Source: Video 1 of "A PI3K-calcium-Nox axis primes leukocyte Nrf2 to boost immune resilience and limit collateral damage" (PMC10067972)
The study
The authors work on macrophages in living Drosophila embryos. These cells move through the embryo and engulf apoptotic corpses. The study asks how macrophages make reactive oxygen species, how this is controlled, and how the cells protect themselves.

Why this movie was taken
It belongs to the part on membrane phospholipids in macrophages. The embryo is at stage 13, with no wound or drug treatment mentioned. Macrophages express GPH, a GFP-Pleckstrin homology reporter for the phospholipid PIP3, under the macrophage driver serpent-Gal4 (srp>GPH). It is the only marker, shown in greyscale in a single panel. The white asterisk marks one macrophage, at the ventral midline at the start, that the authors follow; a white arrow marks a place of interest. The paper treats vacuoles in the cell body as a sign of earlier corpse uptake. Each frame is a maximum projection, after a 3D Gaussian blur, of eight planes 1 µm apart. There are 12 frames; the printed clock runs from 00:00:00 to 00:22:00, read as 22 min, or about 2 min per frame. Scale bar 10 µm.

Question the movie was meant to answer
What does the marked macrophage do over time, and where in the cell is the PIP3 reporter signal, and does this change?

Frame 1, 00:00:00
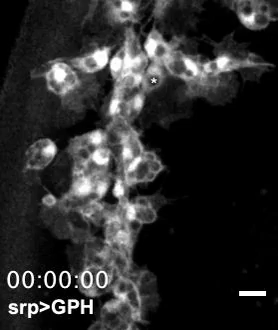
Macrophages in this embryo clear apoptotic corpses while dispersing through the body. From other work, they travel along the ventral midline beside the developing nerve cord, then spread sideways into segmental paths; contact repulsion helps space them. Class I PI3-kinase makes PIP3 on the inner face of the plasma membrane, and in phagocytes generally also on forming phagocytic cups, where it helps direct actin and membrane remodelling. GPH binds PIP3 through its PH domain, so local recruitment can report where the lipid is made, while unbound probe stays in the cytosol and nucleus.

At this moment most macrophages are still packed along the midline, but several lie lateral to it, some stretched out or spreading broad, thin lamellae with fine spikes. Many bodies hold dark vacuoles outlined by GPH, evidence of earlier corpse uptake. Edges and vacuole rims carry reporter, whereas the brightest compact patches are probably nuclei holding unbound probe, not PIP3 hotspots. Lamellae look dim partly because they are thin in projection, so faintness alone does not mean low PIP3.

The marked macrophage sits against the midline column, with modest signal around a dark, probably vacuolar region. The question is whether it leaves or engulfs, and whether PIP3 redistributes as it does.

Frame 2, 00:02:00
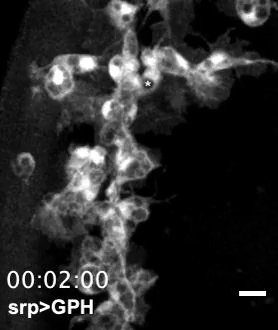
The marked macrophage has not left the midline. It still abuts its neighbours in the column, and its small displacement is hard to separate from a general shift of the tissue. The signal in its body is stronger beside the asterisk, but this patch is broad and compact rather than a rim, so it could be the nucleus or thicker cytoplasm turning into the projected planes. It is not yet evidence of new PIP3. The dark spot I called vacuolar lies under the asterisk and its dark outline, so that reading is uncertain.

Its neighbours are more active. On one flank, an elongated macrophage has moved its body about 5 µm outward, a plausible migration step, and now abuts or overlaps the vacuolated cell, with a thin strand reaching back toward the midline. On the other flank, a spread cell keeps its fan-shaped lamella while its edge changes, probably through actin-driven protrusion and retraction. Vacuole rims remain GPH-positive in several cells, but no new engulfment is clear.

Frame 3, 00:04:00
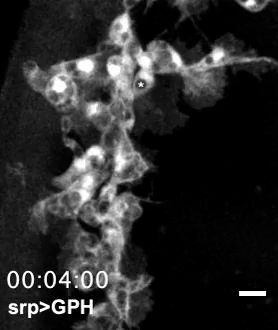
The marked macrophage remains beside the midline, but its body now stands out more clearly from the column, with a dark gap along part of the inner side. This could be an early loosening of contact, or the cells turning within the projection; its small displacement resembles that of nearby midline cells, so it is not yet migration. Its strongest GPH signal is still a compact patch next to the asterisk, while the visible edge carries only a thin rim. No new PIP3-rich front or phagocytic cup is evident.

A broad, thin lamella beside it now has a clearer, scalloped outer margin, consistent with actin-driven spreading, though its owner is uncertain. Across the midline, a macrophage body has shifted outward by a few micrometres, and the clustered cells farther along have stretched into tapered processes, probably as they begin to disperse. GPH still outlines vacuoles in several bodies, so the cells appear to reshape and move while carrying earlier corpse cargo.

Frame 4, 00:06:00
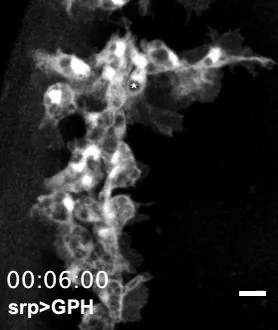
The marked macrophage is still held among its midline neighbours. Its shift of about 2-3 µm is shared by the column, and the dark gap on its inner side has not widened, so my suggestion of early loosening is weakened. GPH stays strongest in the compact patch beside the asterisk, with no clear PIP3-rich front or cup.

Two flank macrophages have separated. The elongated one has lost its taut link toward the midline, probably by rear retraction, and keeps a broad outward-facing end; the vacuolated one has rounded up and moved a few micrometres away from it. Contact repulsion could explain this, though cells overlapping in projection may simply have slid apart. The large dark opening below them is bordered by several cells, so it is probably unlabelled space rather than a vacuole.

Beside the marked cell, the thin lamella has narrowed into lobes with brighter GPH lines, which could be PIP3-rich ruffles or just folded membrane.

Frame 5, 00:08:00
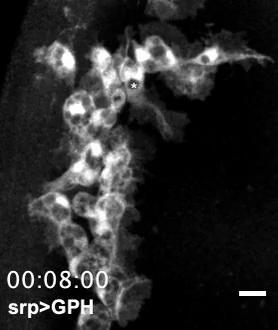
The marked macrophage now looks polarised away from the midline. Its body tapers below the asterisk into a curved arm about 20 µm long that runs into the thin lamella, so this cell probably owns the lamella whose ownership I had left uncertain. The lamella's outer margin has advanced little; the main change is that a thicker arm now joins it to the body, perhaps as cytoplasm and cytoskeleton fill an established protrusion. The cell body has not followed. GPH is stronger in the arm than in the surrounding sheet, but this could reflect thickness, and the brightest patch is still in the body, so PIP3 enrichment at the front is unproven.

Opposite, the rounded, vacuole-laden macrophage has moved about 8-9 µm back against the midline cells, while its former neighbour has shortened and shifted outward. Their widening separation is compatible with contact repulsion. Cells now occupy the large dark opening, supporting its reading as extracellular space.

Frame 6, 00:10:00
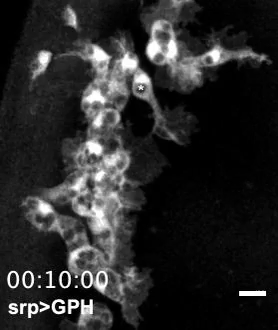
The marked macrophage is beginning to wrap something with its leading front as it separates from the midline. Two GPH-positive lines now part at the end of the arm and meet again along one lamellar margin, enclosing a dark space about 6 by 3 µm. This looks like an early phagocytic cup around an unlabelled corpse, though a folded lamellar edge is still possible and the doubled membrane would brighten by itself. The arm tip has advanced roughly 5 µm, and the lamella now fans from that end, having withdrawn from beside the arm. Actin assembly is probably being confined to one front. Behind it the teardrop body has shifted only about 3 µm, but a dark gap divides it from the column along its inner side, leaving contact mainly at the rear with one midline cell. The brightest patch sits at the cell's rear, opposite the front, which fits a trailing nucleus with unbound probe.

A midline neighbour has spread a broad, thin lamella into space beside the column, while the vacuolated body formerly next to the marked cell has pulled away. On the opposite flank, two macrophages have moved about 7 and 9 µm further outward, so dispersal is not confined to one side.

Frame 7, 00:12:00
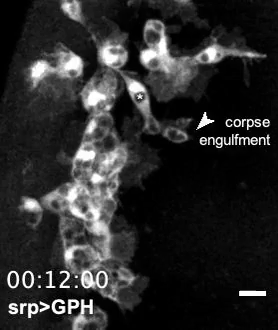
The marked macrophage is now engulfing corpses at its leading front. The fan-shaped lamella has largely withdrawn, and GPH outlines several dark, rounded spaces: one about 5 µm wide at the arm's end, where the single enclosed space lay 2 min earlier, a larger oval just beyond it and a smaller, less complete loop. The authors label this corpse engulfment. In other work, fly macrophages envelop corpses with the lamellipodium itself [PMC7262594], so the missing sheet may have been folded into these cups. The rims fit PIP3-bearing membrane wrapping unlabelled corpses, where PI3-kinase would help complete engulfment. But doubled membrane brightens them too, and in this study's control macrophages plain GFP also outlines vacuoles, so a rim alone does not prove PIP3. Projection cannot show whether the rings have sealed.

The body has become a spindle, its rear drawn into a thin tether to a rounded midline cell, so it is probably under tension between the front and the remaining contact. The brightest patch remains rearward, apart from the engulfment site.

On the opposite flank, a macrophage has lost its long, thin process and moved about 10 µm outward, probably pulling its body forward.

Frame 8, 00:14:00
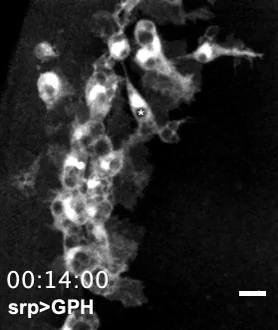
The marked macrophage is now hauling its body up to the engulfment site. Its body has advanced about 5-6 µm while its rear has stretched into a thin tether, still reaching toward the rounded midline cell, which has itself shifted away. The arm has shortened so that the nearer GPH-lined space sits almost against the body. This probably reflects actomyosin contraction pulling against a front anchored on the corpses, with the tether as a lagging attachment.

The outer oval has become a more compact cluster of GPH-rimmed compartments about 2-3 µm closer in, with fine processes beyond it. The cell may be gathering its cargo, but closure cannot be judged. The rims do not brighten, so PIP3 is not clearly rising. A new strand links the arm base toward a midline neighbour; its owner is uncertain.

On the opposite flank, two touching macrophages have separated, compatible with contact repulsion. Another vacuolated macrophage has pushed a thick arm into its lamella, as the marked cell did earlier.

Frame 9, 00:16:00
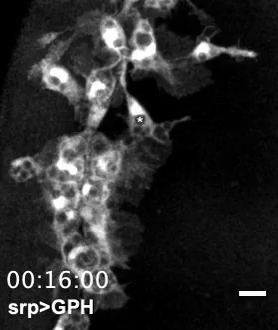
The marked macrophage has closed most of the distance to its cargo. Its body has advanced about 3 µm and the outer GPH-rimmed cluster has come in by a similar amount, so dark compartments now sit at the body's broadened front. This fits the cell drawing captured corpses inward, though projection cannot prove they are internalised. The rims persist without brightening, so PIP3 may be maintained there rather than surging. A fine process still projects beyond the cargo, and a dim sheet has spread beneath the front, suggesting protrusion continues; the sheet's owner is uncertain.

At the rear, the tether has not broken. It has lengthened from about 10 to 15 µm and carries several times more GPH, so cytoplasm has probably flowed into it or a neighbour's process lies along it. It now meets thin processes from neighbouring macrophages at a shared junction, while the rounded midline cell has moved about 5 µm away. These contacts are probably under tension. In other work, colliding fly macrophages couple their actin networks through a transient adhesion and build up tension before they repel [PMC4398973], a possible parallel here.

The midline neighbour has stretched into a spindle, leaving only a narrow link to the column as the cluster opens up.

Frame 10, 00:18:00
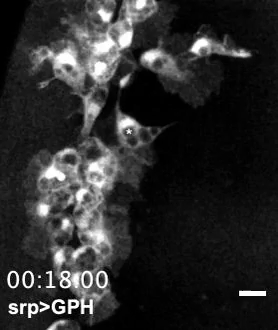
The shared junction has come apart, and the marked macrophage has lost its taut rear link. Its tether is now thin and shorter, ending in a small bright bulb, with only faint membrane between this and the midline cells. The bulb probably holds cytoplasm collected as the tether recoiled, rather than concentrated PIP3. The vacuolated macrophage formerly at the junction has moved about 6 µm outward behind a broad lamella, while the spindle-shaped neighbour's main body seems to have drawn back into the midline cluster. Release of tension followed by dispersal fits contact repulsion, though the cells' crowding makes identities uncertain.

The marked cell has shifted about 6 µm, of which roughly half is shared by the adjacent column, so only about 3 µm is its own movement. Its cargo now lies in a row against the rounded body, the outer compartments about 2-3 µm closer and tapering into the front process. The rims have brightened modestly, by about 15-45%. They now sit against thicker cytoplasm, so this need not mean new PIP3, and it is far short of a sharp surge. Internalisation looks likelier but is unproven.

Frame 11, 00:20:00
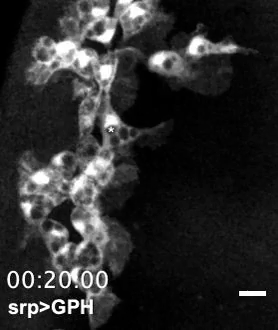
The marked macrophage has swung back about 6 µm toward the midline. Nearby cells shifted much less or outward, so this is more than tissue drift. Its rear is now a broad strap merging with a midline macrophage, and a second strap reaches the cluster on its other side. The rear link I reported as lost was therefore only slack or quickly remade, and the bulb may not have been recoil. Renewed adhesion and actomyosin contraction probably pull the body back.

The dark compartments travelled with the body and sit slightly closer together, which strengthens the case that the corpses are inside vacuoles. GPH still outlines them without clear brightening, so PIP3 may persist on the vacuole membrane, though cytosolic probe around dark cargo would look similar. The front tip has stayed put while its process lengthened and opened into a small, thin lamella, so protrusion has resumed beyond the cargo.

Farther along the midline, macrophages have parted around a new gap, so the column is still loosening.

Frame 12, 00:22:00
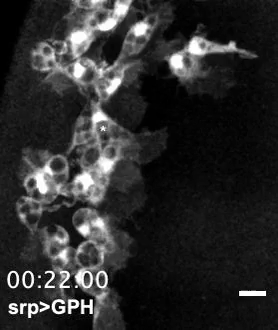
The marked macrophage ends back among midline cells, with its cargo inside a broad, triangular body. Its body has shifted another 3-5 µm inward, and its narrow front process has flattened into a wide lamella without advancing its tip. Branched actin probably drives this spreading, although a vacuolated neighbour now overlaps its base, so the lower margin's owner is uncertain. Over 22 minutes, the cell has reached out, engulfed corpses and rejoined the column, but not where it began: it has moved about 17 µm along the midline, while the column cells ahead of it shifted little that way. Engulfing has therefore gone with real migration along the column, rather than lateral dispersal.

The compartments now cluster around the asterisk, consistent with internalised corpses. Their GPH rims look less crisp than at capture, but they are no dimmer; the interiors have become brighter, as expected when flattened cytoplasm and a neighbour overlap them. PIP3 could still be falling as the phagosomes mature, but these frames do not show it. The brightest patch remains rearward, probably nuclear.

Around it, the column keeps breaking up: a slack, wavy strand joins two separating groups, and a lateral macrophage has moved about 6 µm outward to touch another, so contact does not always mean immediate repulsion.

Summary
Embryonic macrophages combine dispersal with corpse clearance. PIP3, made by class I PI3-kinase, is known from other phagocytes to help complete the engulfment of large targets [PMC4634337]; GPH reports where it accumulates. At 0-6 min the marked macrophage stayed among its midline neighbours while others, many already vacuolated, changed shape and separated. By 8 min it had polarised, sending an arm into a thin lamella away from the midline, and by 10 min GPH-positive membrane already enclosed a dark space at the arm's end. At 12 min most of the lamella had withdrawn and GPH outlined several rounded, unlabelled spaces, labelled corpse engulfment by the authors. From 12 to 18 min the body and cargo drew together, probably by actomyosin contraction, while a rear tether stretched to a junction shared with neighbours at 16 min, then slackened. By 20-22 min the cell had rejoined the column, about 17 µm farther along the midline than it began, its compartments clustered in the body and a new lamella spreading. Around it, the column loosened into smaller groups.

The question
The movie answers this partly. The cell's behaviour is fairly clear: it reaches out (8-10 min), begins to enclose (10 min) and engulfs corpses (12 min), gathers its cargo (12-18 min) and rejoins the midline cells at a new place (20-22 min), though projection hides when the cups sealed. GPH does redistribute: rims appear around the dark spaces at 10-12 min and persist to the end. They hold steady to 16 min, then rise modestly as the compartments enter thicker cytoplasm; by 22 min they look less crisp because their interiors are brighter, not because the rims are dimmer. The brightest patch stays in the body, rearward once the cell polarises, and is probably the nucleus. PIP3 on the engulfing membrane is likely, but not separable here from doubled membrane or cytosolic probe: in the study's control macrophages, plain GFP outlines vacuoles too. Two-minute sampling could also miss a brief PIP3 peak.

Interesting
1. The fan-shaped lamella mostly withdrew as corpse rims appeared, and a lamella reopened once the cargo was near the body. The sheet may have been used as the cup, as fly macrophages envelop corpses with lamellipodia [PMC7262594], rather than lost to competition between migration and engulfment. Fly macrophages stay motile while engulfing [PMC7612538], and this cell moved along the midline with its cargo. Competition for PI3-kinase is less likely, because PI3-kinase signalling is reported to be needed specifically for wound responses among these cells' embryonic migrations [PMC4194352]. Confidence is low to moderate from one cell. Image an actin reporter with labelled corpses in many cells, every few seconds.

2. The marked cell's tether met neighbours' processes at 16 min, and the cell later rejoined the column. Contacts may bear tension and draw a feeding cell back. The contact is fairly clear, the force a guess. Laser-cut the tether and measure recoil; label cells individually to settle identities.

3. Rims persisted on the marked cell's new compartments for about 10 min, and on neighbours' apparently older vacuoles throughout. In zebrafish neutrophils a PIP3 probe surges after cup closure and then usually fades [PMC12444860], so lasting rims here are either sustained PIP3 or simply cytosol around dark cargo. Confidence in PIP3 is low. Compare GPH with a PIP3-blind mutant probe and a general membrane marker, add Rab5 or Rab7 to stage phagosomes, and inhibit PI3-kinase.

